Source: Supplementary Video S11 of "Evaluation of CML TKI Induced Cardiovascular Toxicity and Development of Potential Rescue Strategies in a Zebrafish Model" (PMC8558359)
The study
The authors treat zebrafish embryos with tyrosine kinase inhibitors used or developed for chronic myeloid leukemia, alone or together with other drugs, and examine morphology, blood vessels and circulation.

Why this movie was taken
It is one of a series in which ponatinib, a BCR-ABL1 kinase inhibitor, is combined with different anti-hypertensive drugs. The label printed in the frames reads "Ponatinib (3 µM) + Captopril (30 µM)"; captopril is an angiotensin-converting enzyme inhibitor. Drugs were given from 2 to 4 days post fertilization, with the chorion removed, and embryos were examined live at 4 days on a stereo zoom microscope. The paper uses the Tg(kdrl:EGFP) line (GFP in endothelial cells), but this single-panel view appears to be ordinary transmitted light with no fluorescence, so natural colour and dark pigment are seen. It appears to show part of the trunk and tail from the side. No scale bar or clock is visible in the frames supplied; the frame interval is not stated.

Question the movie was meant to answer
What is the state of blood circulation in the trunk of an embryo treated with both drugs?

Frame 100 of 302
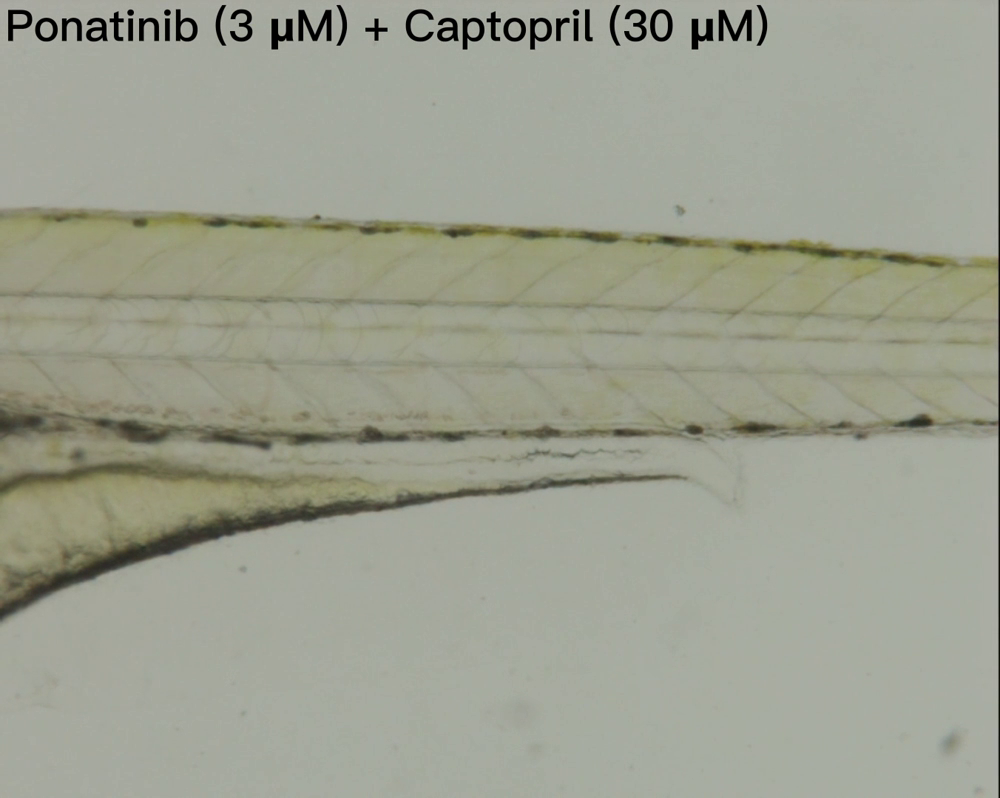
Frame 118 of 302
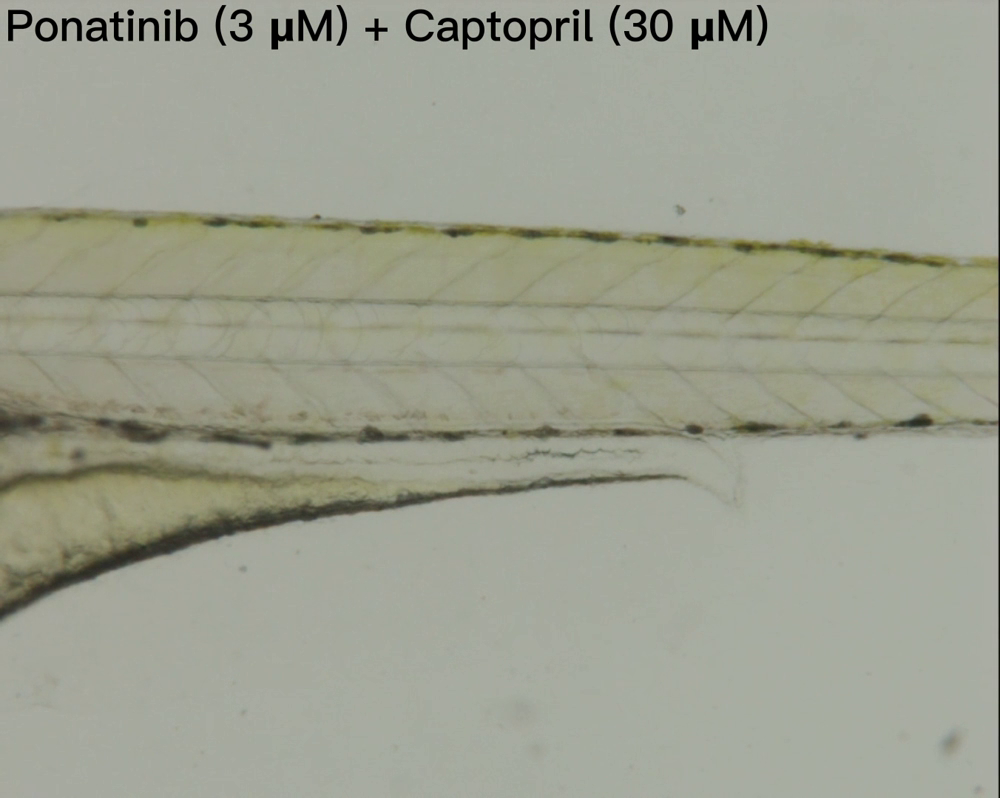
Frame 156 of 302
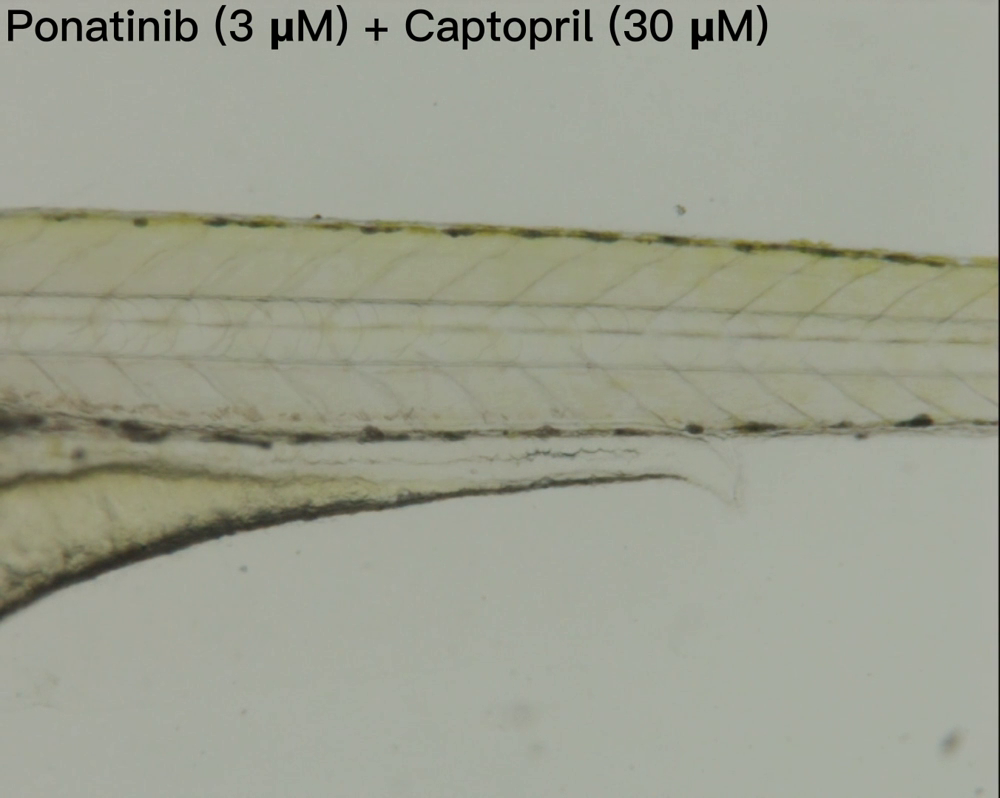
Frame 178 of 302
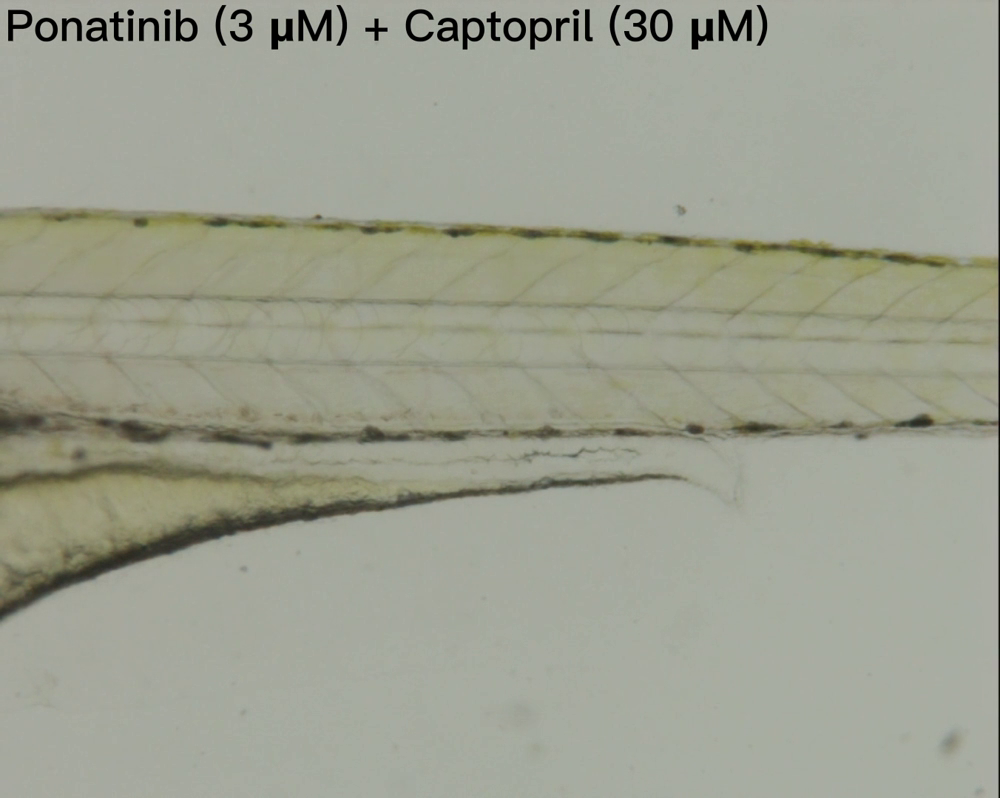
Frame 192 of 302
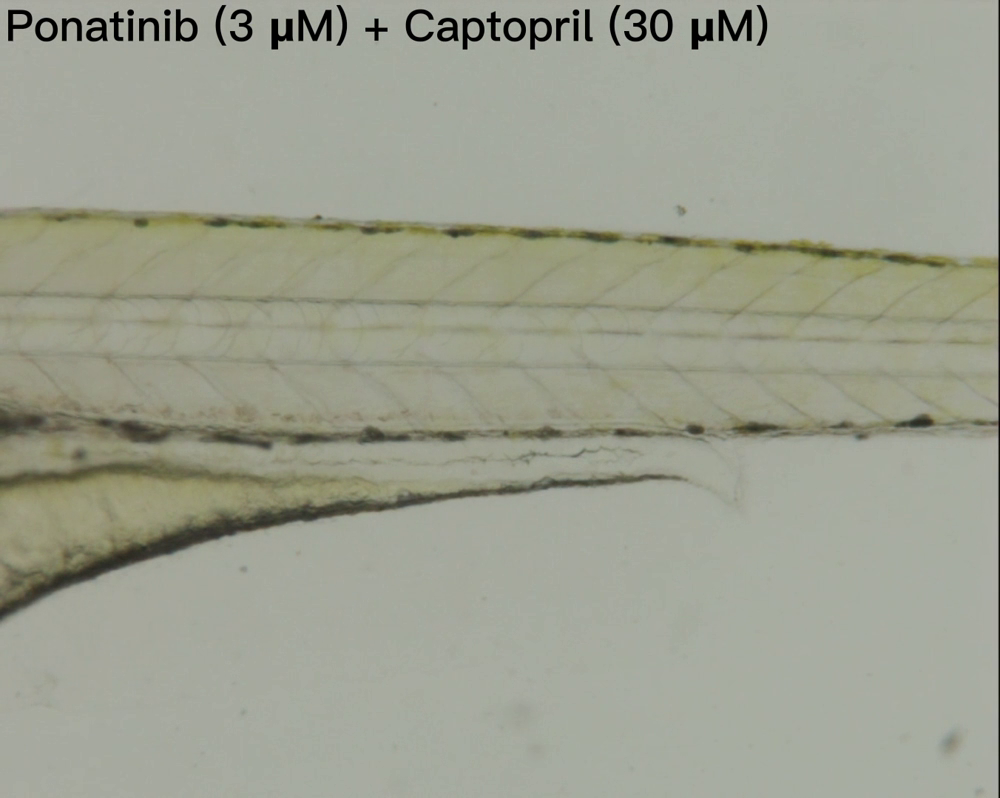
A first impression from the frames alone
Red-cell traffic hands over from one arterial-venous pair of intersegmental vessels to the next while the aorta keeps flowing. Seen: the fifth (venous) and sixth (arterial) vessels start to carry cells at about 100-118. The third and fourth slow at about 206 and almost stop by 223, while aortic trains still pass their mouths at 246. A uniform fall in heart output should slow all branches together, so local resistance or unequal sharing of cells is needed. Known: a red cell in a narrow vessel raises that vessel's resistance, and sparse cells split unevenly at forks. Inference: the dense train in the third vessel may have raised its own resistance and diverted later cells to the next pair, giving a slow self-switching of flow. Active narrowing by endothelium or mural cells is the alternative, and would matter because ponatinib hits vascular kinases and captopril targets a vasoconstrictor pathway.

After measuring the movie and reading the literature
Blood flow shifts between neighbouring trunk vessels
In one drug-treated zebrafish embryo with very slow blood flow, one small trunk artery stopped and its neighbouring vein slowed, while the next artery-vein pair, which had started about 90 frames earlier, kept flowing and the stretch of aorta feeding it sped up, so flow was re-shared between branches rather than failing everywhere.

What cannot be tested comes first: this view shows no vessel calibre, plasma or heart, and it is one embryo. The redistribution is seen; its cause is inferred.

After registration, a map of temporal change reveals seven intersegmental vessels. ISV4, an artery, carries cells dorsally at about 2.5 px/frame until about frame 155, slows near 180 and is essentially stopped by 205-220. ISV3, its likely venous partner, falls from 1.6 to 0.4. ISV5 and ISV6 show no coherent motion until about 105-120, then mostly run near 1 px/frame to the end. ISV2 holds its speed in 10 of 11 windows; ISV1 does so in 8 of 11, with three poor fits. Lines through vessel-free tissue give no consistent motion. So 1 of 7 vessels stops, 1 slows, 2 start, 2 persist, and ISV7 stalls early and moves late.

The aorta is an independent check. Before frame 190, aortic cells drop from about 2.3 to 0.65 px/frame at the ISV4 mouth; after 215 they pass it almost unchanged, 1.3 to 1.2 (similar). If aortic calibre is constant, ISV4's share has gone and flow toward ISV5/6 has about doubled. A uniform fall in heart output cannot do this. Two results do not fit neatly: only about one third of ISV4's lost flow reappears downstream, and the flow leaving ISV2 falls although ISV2 and the aorta upstream appear unchanged (4.4 to 4.1). The balance is unresolved.

The reader's cause is contradicted by order. ISV5/6 start some 90 frames before ISV3/4 slow. ISV3's dense train has largely left while ISV3 still runs at full speed. The event preceding ISV6's start is a stall of the aorta beyond it at about frame 75. For ISV4, cell crowding or lodging is plausible: it darkens and fixed dark bands appear as it stops. But darkening began about 100 frames earlier, and ISV6 shows a late band at a tissue line while flowing, so lodging is unproven. Active narrowing or an outlet change remain possible.

Of five other movies none shows a switch, and only bosutinib is readable; no vessel stops there and one slows about two-fold. Neither captopril nor ponatinib can be implicated.

The source paper's text and figures that I read describe defective circulation and narrowed vessels, not per-vessel dynamics. The nearest known work shows red cells raising resistance and redistributing flow in this same network (PMC5747476); local occlusion redistributing flow is also noted (PMC10721208). What is left is one clear, vessel-resolved instance of a known kind.

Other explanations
1. Uniform fall in heart output as sole cause: under 5%; the ISV4-6 aorta speeds up and ISV2 holds. Partial fall plus local effect: possible; upstream lag speeds 4.4 / 4.2 / 4.1 argue against a large one.
2. Active narrowing of ISV4: about 15%. Calibre is not measurable; the stop over 30-50 frames fits either reading.
3. Outlet or DLAV change on the ISV3 side: about 15-20%. For: cells pile at the ISV3 mouth at 85-145. Against: ISV3 keeps 1.6-1.7 px/frame for about 35-50 frames after that.
4. Only cells missing, plasma unchanged: about 5%; speeds change, and the aortic step at the ISV4 mouth disappears. No plasma tracer, so not fully excluded.
5. Drift, focus or codec artefact: under 3%; neighbouring ISV2 unchanged in the same frames, vessel-free lines negative.

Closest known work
Nearest: PMC5747476 (opened, passages). Same 4-dpf zebrafish trunk; each red cell raises its fine vessel's resistance (occlusive feedback) and redistributes flow; cell number per vessel fluctuates. It treats average uniformity in healthy fish; the passages read do not describe one vessel stopping while its neighbour runs. Left as new: a vessel-resolved stop with measured aortic re-sharing, in one slow-flow treated embryo.
PMC10721208 (opened, passages): CFD of zebrafish ISVs; lumen changes redistribute pressure; says occlusion by heavy RBC flow or clot can redistribute flow around a vessel. No live switch in passages read.
PMC6750893 (opened, passages): cortical network model; particulate blood causes temporal fluctuations; cites Kiani 1994.
PMC6112840 (opened, passages): ponatinib suppresses ISV formation; nothing on switching in passages returned.
PMC9270315 (abstract opening only): theory of self-sustained flow oscillations.
PMC12340613, PMC13334891 (abstract openings only): transient capillary stalls in brain.

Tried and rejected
Whole-vessel fits including static tissue lines gave false zeros for ISV2 and ISV4; fixed in a check. 36-frame half-vessel windows were too noisy to refine onsets. Upstream aortic speed depends on method: 3.5-5.0, 2.0-2.7, 4.0-8.6 by shear and 4.1-4.4 by lag; only the lag trend is used, cautiously. Two-point lag tracking beyond ISV2 gave inconsistent values from repeated cell patterns (for example 0.83 and 5.21 in the same late epoch; 4.4, 60 and 5.2 for 365-485) and was not used; this is a weakness, though the shear fits and the streaks agree. DMSO speeds unreadable. Frame rate unknown: no seconds or micrometres given.

